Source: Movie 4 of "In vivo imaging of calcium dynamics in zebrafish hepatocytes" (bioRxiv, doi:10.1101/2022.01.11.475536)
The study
The authors made a transgenic zebrafish line that expresses a calcium sensor in hepatocytes, and use it to film calcium in the left liver lobe of living larvae during growth, feeding, ethanol exposure and laser ablation of cells.

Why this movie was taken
Larvae use up their yolk at about 4-5 days post-fertilization (dpf) and then need food, so the authors compared nutritional states. Both larvae are Tg(fabp10a:GCaMP6s) at 7 dpf: left panel, unfed ("Starve"); right panel, fed rotifers from 5 to 7 dpf ("Fed"). GCaMP6s in the hepatocytes is green and brightens when cytoplasmic calcium rises. Larvae were immobilised with the neuromuscular blocker tubocurarine and mounted in agarose. Dorsal is up, ventral down, anterior right, posterior left. Confocal stacks (planes 6 µm apart, about 90 µm deep, probably shown as maximum projections) were taken every 45 s; 20 frames, clock in min:s from 00:00 to 14:15. Scale bars 50 µm; the two panels are at different magnifications.

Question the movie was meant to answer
Does hepatocyte calcium activity differ between starved and fed larvae, and if so, how and where in the liver?

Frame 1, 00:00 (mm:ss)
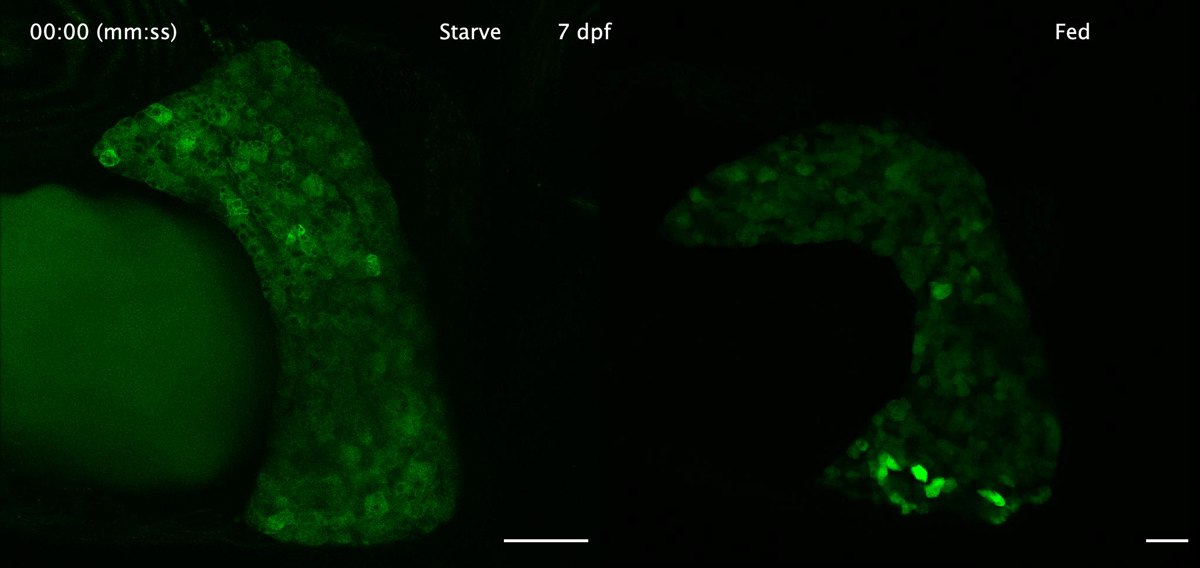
The system is the left liver lobe of two living 7 dpf larvae, a sheet of hepatocytes packed around blood sinusoids and bile canaliculi. These cells store and release glycogen and lipid, secrete bile and process what the gut absorbs. In other hepatocytes, hormones and nucleotides trigger IP3-driven calcium release from the ER, and the resulting spikes control glycogen breakdown, mitochondrial metabolism and bile secretion; gap junctions can pass signals between neighbours. With the yolk used up, feeding decides whether the liver is supplied or must draw on reserves, so the experiment asks whether nutrition changes this signalling.

At the start, the fed lobe holds most hepatocytes at low calcium, while a few cells near its ventral edge are intensely bright and probably caught mid-transient. The starved lobe shows no such cluster: modestly bright cells are scattered, mainly dorsally, many with dark centres, as expected if cytoplasmic GCaMP6s is excluded from nuclei or large inclusions. By the scale bars, the fed lobe is considerably larger, roughly 490 versus 300 µm dorsoventrally, consistent with nutrient-supported growth. The smooth glowing body that the starved lobe curves around lacks hepatocyte structure and is probably the autofluorescent intestine: in 6 dpf larvae of the same study the body in this place shows the folds of a gut lining. One frame cannot separate high calcium from high sensor expression; only changes over time will.

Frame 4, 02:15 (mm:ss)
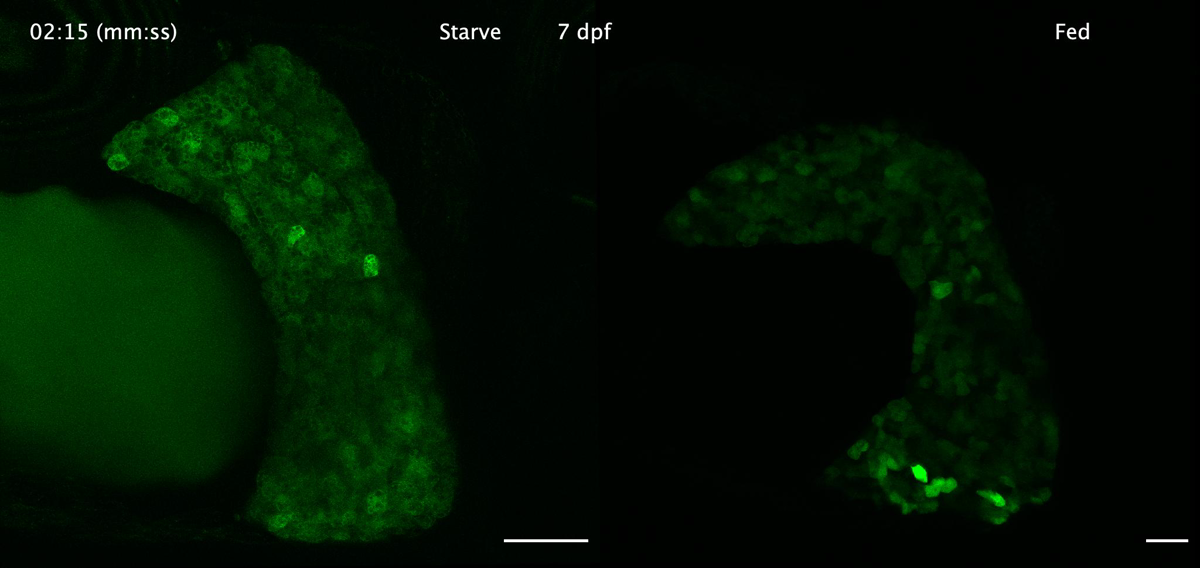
In the fed lobe, ventral hepatocytes change calcium in opposite directions while touching or nearly touching, so each cell seems to regulate its calcium largely on its own. The cell at the cluster's posterior side loses about half of its GCaMP6s signal, mainly in the first 90 s, as expected when SERCA and plasma-membrane pumps clear a calcium rise. Meanwhile a hepatocyte just anterior to the brightest one dips and then rises to about one and a half times its starting signal by 01:30. My earlier "mid-transient" reading fits the first cell; the persistent ones may have sustained calcium, unresolved rapid spiking or high sensor expression, and the brightest is at the display ceiling, so small changes in it are hidden. No wave crosses the lobe. The quiet mid-lobe and dorsal tissue fades by about 14%, from falling resting calcium or bleaching.

In the starved lobe one mid-lobe cell near the anterior edge brightens by about half within 45 s and stays up, while the tissue around it is unchanged, so this is probably a real single-cell calcium rise. A second, more posterior one ends little changed. Many dorsal cells contain several round dark inclusions, too many to be nuclei alone; these are probably lipid droplets, which fasting builds up in zebrafish larvae of this age (PMC7911188), or vacuoles that exclude the sensor.

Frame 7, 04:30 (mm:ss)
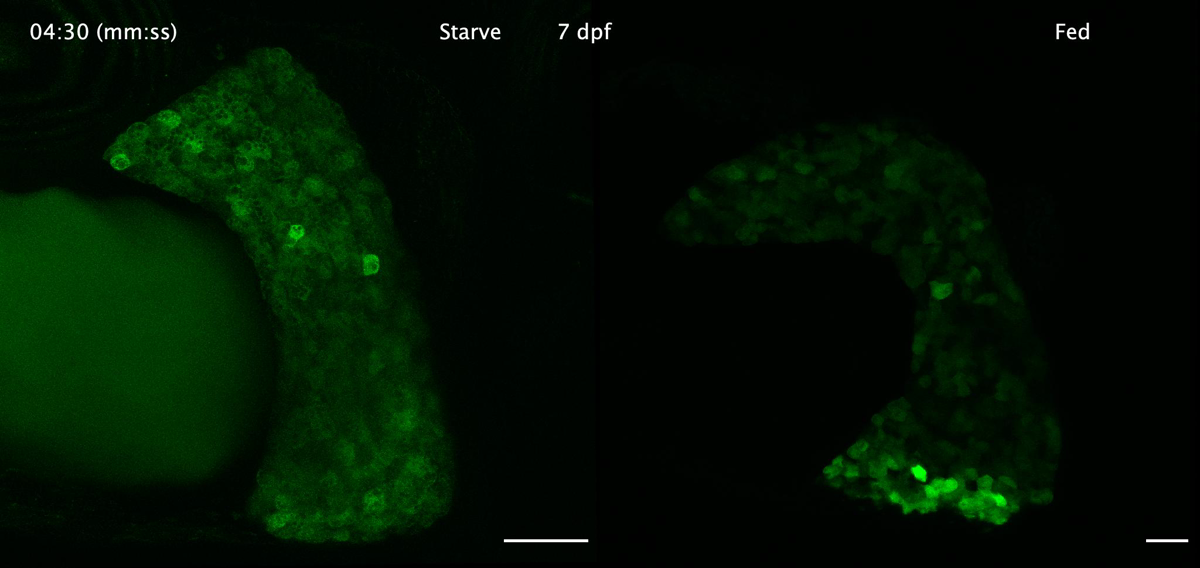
In the fed lobe, calcium rises across a neighbourhood of ventral hepatocytes, from two starting points. Cells at the posterior ventral tip begin to brighten by 03:00. At 03:45 a single cell lights up farther anterior along the same edge, about ninefold above its earlier signal, and by 04:30 a contiguous group around it has joined. Mid-lobe and dorsal hepatocytes stay dim, so the response is regional. This revises my view that cells act largely on their own: neighbours are now recruited together. One cell leading its group suggests a more sensitive initiator that passes IP3 or calcium through gap junctions or releases ATP; a shared blood-borne hormone or nutrient cue reaching the most sensitive cell first would look the same. In other livers, calcium waves cross many cells within seconds, so 45 s sampling cannot establish whether one travelled here. A dark spot among the anterior responders may be a silent or poorly expressing cell, or a vessel. The brightest cell remains high, favouring sustained calcium or strong expression over a single transient.

The starved lobe recruits no such group. Of its two mid-lobe cells, the anterior one is already fading from its peak and the posterior one is somewhat brighter, so they do not act together.

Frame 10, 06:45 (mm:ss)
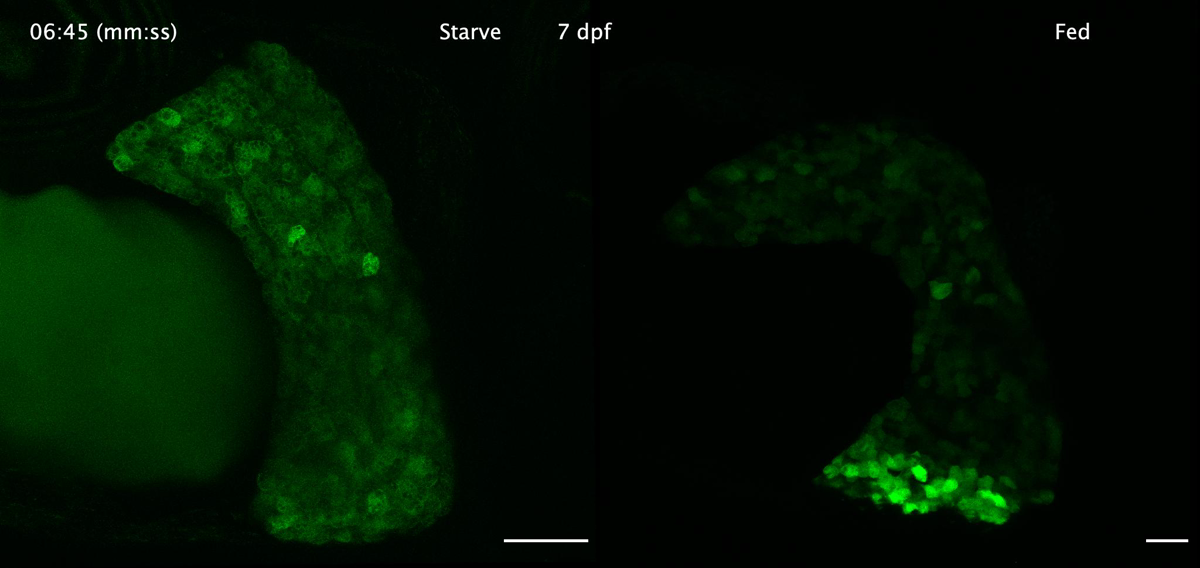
In the fed lobe, the calcium response fills in the ventral end while the anterior group oscillates. Hepatocytes between the posterior tip and the anterior group climb through the whole interval and are still rising at 06:45, some more than doubling since 04:30. The anterior group does not simply stay high: several of its cells peak near 05:15, dim together by 06:00 and brighten again by 06:45. Changes this fast and reversible are too quick for new sensor synthesis, so they report calcium.

The tip and the anterior group peaked before the cells between them, so recruitment closes in from two ends rather than sweeping as one front. The shared dip and rebound suggest that at least the anterior cells are firing repeated rises, many possibly missed at 45 s sampling, rather than holding one plateau; the middle cells' slower climb could still be sustained release and entry. The border with dim mid-lobe cells persists. A local cue, such as blood-borne nutrients or hormones, or ventral cells being more sensitive, could explain this, with gap junctions perhaps helping to recruit neighbours.

The starved lobe still recruits no group. Its two mid-lobe cells stay bright, and changes in their internal pattern accompany tissue shift, so probably reflect a different optical section.

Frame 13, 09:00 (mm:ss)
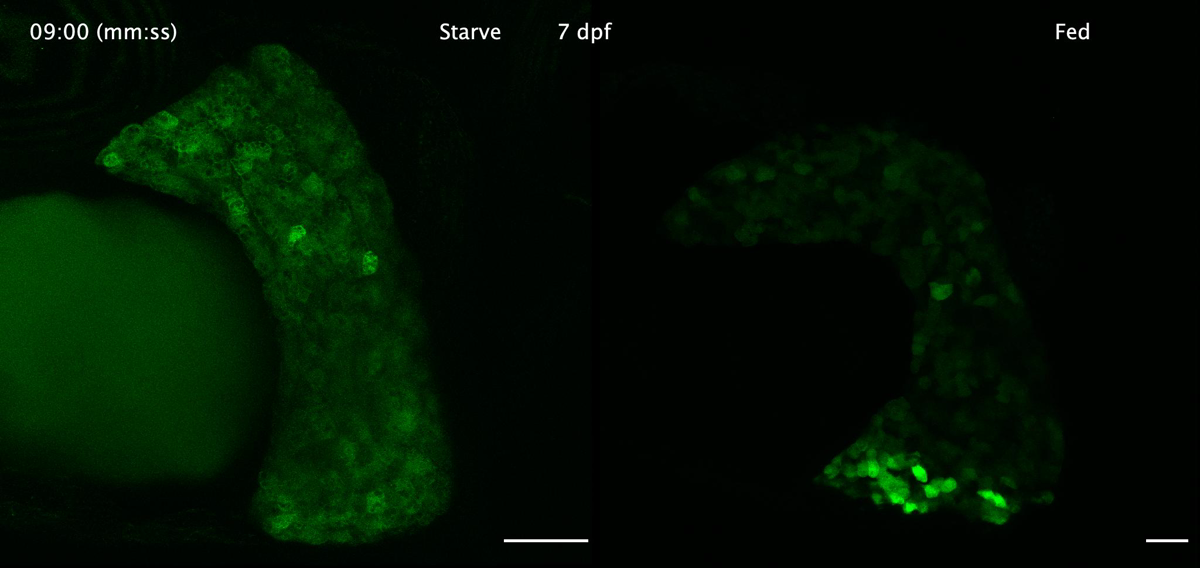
The fed lobe is now clearing its ventral calcium rise, and recovery differs between neighbours. Many hepatocytes in the anterior group lose GCaMP6s signal steadily from 06:45, several returning close to their dim starting level by 09:00. At the posterior tip recovery starts later and is mixed: one cell falls by about half, others by a quarter, and a cell just anterior to the tip is still slightly brighter than at 06:45. Photobleaching cannot explain losses of up to three quarters, since the dim remainder of the lobe fades by less than a tenth in the same time.

Recruitment was shared, but shutdown looks more cell-specific. The stimulus may have weakened or paused, so IP3 falls and ER and plasma-membrane pumps outpace release; differences in receptors, pumps or remaining IP3 could explain the stragglers. Most of the anterior response was therefore a reversible episode lasting a few minutes. The cell that has stayed brightest throughout remains at the display ceiling, so a modest fall in it would be hidden; strong sensor expression or sustained calcium are both possible.

The starved lobe still recruits no group; its posterior dorsal tip shifts with the adjacent glowing body, so its changes there look mechanical.

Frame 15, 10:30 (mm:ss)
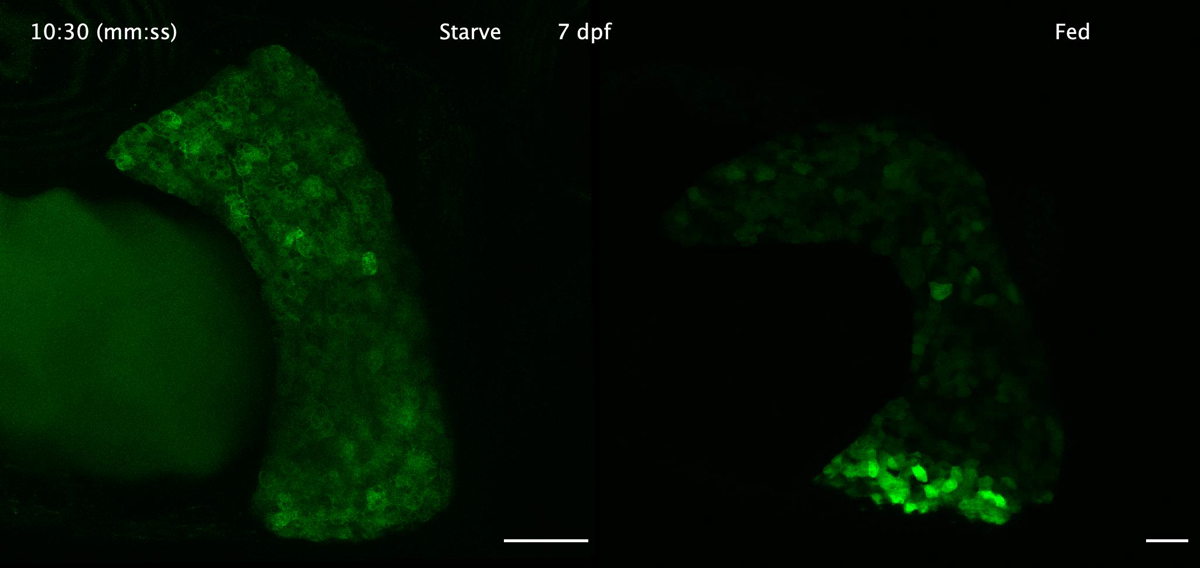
The fed lobe fires a second shared calcium rise in the same ventral territory. The anterior group leads: some of its cells are already turning upward by 09:45, while hepatocytes toward the posterior tip are still losing signal. By 10:30 GCaMP6s climbs in many hepatocytes at once, in the anterior group, in the stretch behind it and at the posterior tip. Many are the same cells that dimmed earlier, so ER stores and sensor had recovered enough to respond again. The previous fall therefore looks like a pause between episodes.

The tip was among the first to rise in the first episode and now follows, so no fixed initiating end sets the direction. Onsets about six minutes apart could reflect pulsed delivery of a hormone, nutrient or ATP, or recovery of IP3 receptors and stores under steady stimulation; two episodes cannot establish a rhythm. Near-simultaneous recruitment favours a shared cue or fast coupling, while the persistently dim mid-lobe argues for regional access or sensitivity.

The starved lobe again recruits no group, and its two mid-lobe cells have faded to about or slightly below their starting brightness. Its neighbouring body changes outline as the lobe's posterior dorsal tip shifts, probably gut movement, since tubocurarine spares smooth muscle.

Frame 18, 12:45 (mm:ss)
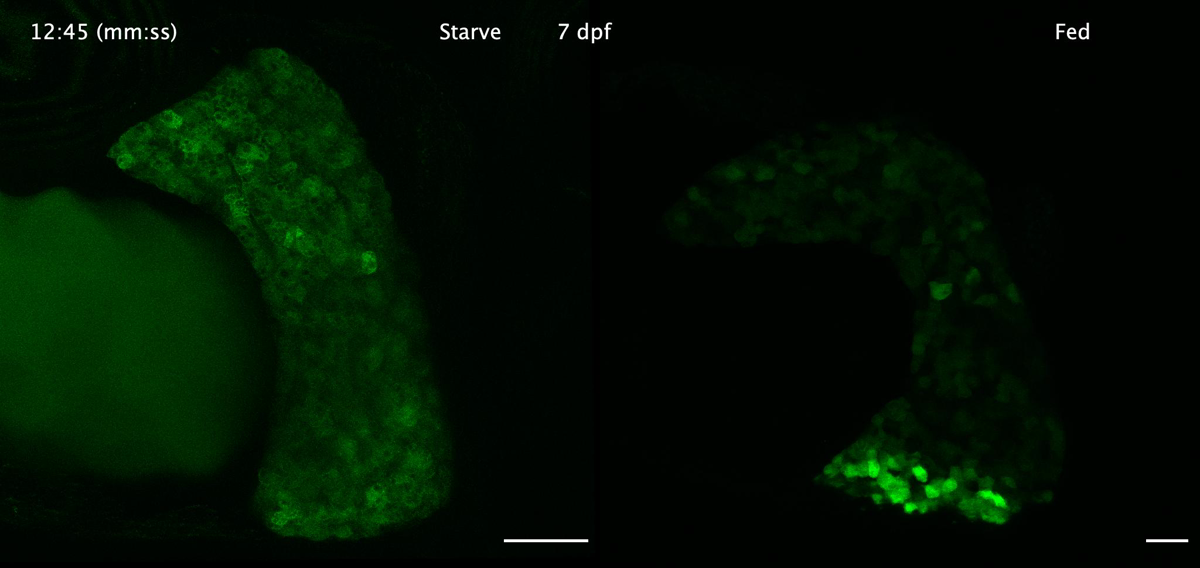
The fed lobe keeps its second ventral calcium episode going, but the anterior group again oscillates rather than holding a plateau. Its cells dim from 10:30 to 12:00, some by a quarter and one by more than half, then partly brighten together by 12:45, echoing the shared dip and rebound of the first episode. Hepatocytes nearer the posterior tip behave differently: they peak about one frame later, near 11:15, and then stay close to that level. The rest of the lobe fades smoothly through these minutes, so the anterior dip is cellular and not a loss of focus.

GCaMP6s reports a single calcium spike for only seconds, so the anterior group is probably firing repeated rises, undersampled at 45 s; the posterior cells could be doing the same out of step, or sustaining calcium by release and entry that balance the pumps. The shared timing again favours coupling or a common cue within the group.

The active territory does not expand. If gap junctions relay the signal, it fails to spread past the mid-lobe border, which again favours local cue delivery or local sensitivity.

The starved lobe still recruits no group. Its two mid-lobe cells stand at or below their starting brightness, and small changes elsewhere accompany tissue shift.

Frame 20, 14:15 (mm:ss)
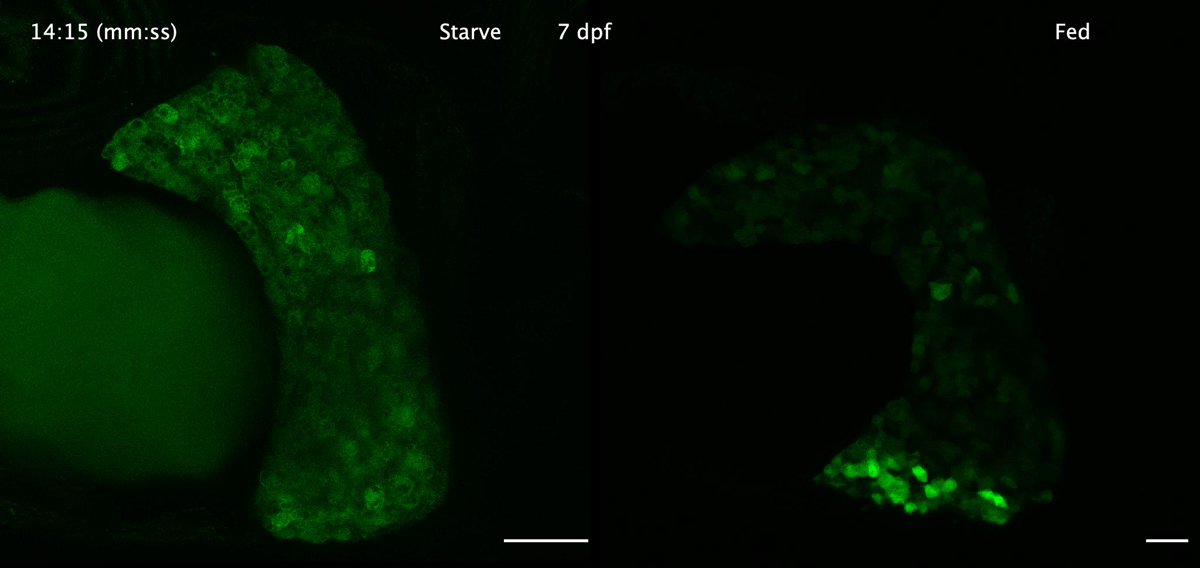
The fed lobe is ending its second ventral calcium episode, and the anterior cells are again recovering first. They fall somewhat by 13:30 and much further by 14:15, leaving the group's brightest cell and a few neighbours. Hepatocytes toward the posterior tip fade less. The anterior group was active for roughly three minutes in both episodes, each time with a dip and rebound inside it, and its two shutdowns are about six minutes apart. This suggests bursts of faster calcium rises under a slower control, probably either pulsed stimulation or slow feedback on IP3 and calcium release, with release or clearance differing between cells. Two cycles still do not prove a rhythm. Outside the territory, one mid-lobe hepatocyte at the anterior edge brightens slowly while its surroundings fade, without following the ventral episodes.

The starved lobe ends without any group response; its dorsal tip moves as the neighbouring body changes outline, so changes inside those cells mainly reflect a new optical section. In this pair, coordinated, reversible calcium activity occurs only in the fed larva, confined to its ventral liver. One animal per condition cannot show that feeding caused it or identify the cue.

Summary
Hepatocytes use cytoplasmic calcium to couple hormonal and metabolic signals to glycogen breakdown, mitochondrial activity and bile secretion. From other work, IP3 releases calcium from the ER, pumps clear it, and gap junctions or ATP can coordinate neighbours (PMC6180170). In the fed larva, a few ventral hepatocytes are already bright at 00:00; by 02:15 one has lost about half its signal while another has risen. GCaMP6s then rises across the ventral end: at the posterior tip from 03:00, in a single anterior cell at 03:45 and in the group around it by 04:30, with the cells between still climbing at 06:45. The anterior group dips at 06:00, rebounds at 06:45 and then recovers by 09:00; cells nearer the tip recover later and unevenly. A second episode starts in anterior cells by 09:45, recruits much of the same territory by 10:30, dips anteriorly at 12:00, partly rebounds at 12:45, and fades anteriorly by 14:15. Dorsal and mid-lobe cells never join, apart from one mid-lobe edge cell that brightens slowly out of step. The starved lobe recruits no group. One of its mid-lobe cells brightens by half within 45 s and relaxes over several minutes, and a second rises slightly and fades; most other small changes accompany tissue movement.

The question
Partly. In this pair, activity does differ: the fed liver shows coordinated, reversible calcium episodes confined to its ventral end (from 04:30 and 10:30), while the starved liver shows at most isolated single-cell rises. How it differs is visible as multi-minute episodes, and the shared dips inside them point to bursts of repeated rises in the anterior cells rather than one plateau; 45 s sampling cannot give the true spike rate. The study's other 7 dpf larva, apparently unfed, likewise shows single-cell rises without a group response. The movie cannot establish that feeding is the cause, because there is one larva per condition. It also cannot compare resting calcium, because expression, magnification and possibly display settings differ. Spikes shorter than 45 s could be missed in either liver.

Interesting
1. Calcium activity in the fed anterior group has two timescales: dips and rebounds about two minutes apart, inside episodes that begin about six minutes apart. A single cell leads its group in the first episode. Pulsed cues or slow IP3 feedback could set the episodes, and an initiator cell with gap-junction coupling could synchronise the faster rises. Confidence is high for the repeat and the shared dips, and low for a rhythm. Test with hour-long, second-scale imaging, while blocking IP3 receptors, purinergic receptors or gap junctions.

2. Outside the active territory, the fed lobe loses about half its signal by 14:15, fastest at first: a fall of about 28% by 04:30, then levelling off. Calcium may be settling after mounting, or the sensor may be bleaching. The starved lobe and the study's 6 and 7 dpf livers barely fade, while a 5 dpf liver fades strongly, which argues against simple bleaching if illumination was the same, but this is not known. Confidence is high for the fade and low for its cause. Test with a calcium-insensitive reference protein in the same cells.

3. Dorsal hepatocytes in the starved lobe contain several round, sensor-excluding inclusions. These could be lipid droplets, which accumulate in zebrafish larvae unfed from 5 dpf (PMC7911188), or vacuoles. Confidence is moderate that they are real and low to moderate that they are lipid; the fed panel's lower magnification prevents comparison. Test with lipid and lysosome dyes at matched magnification.

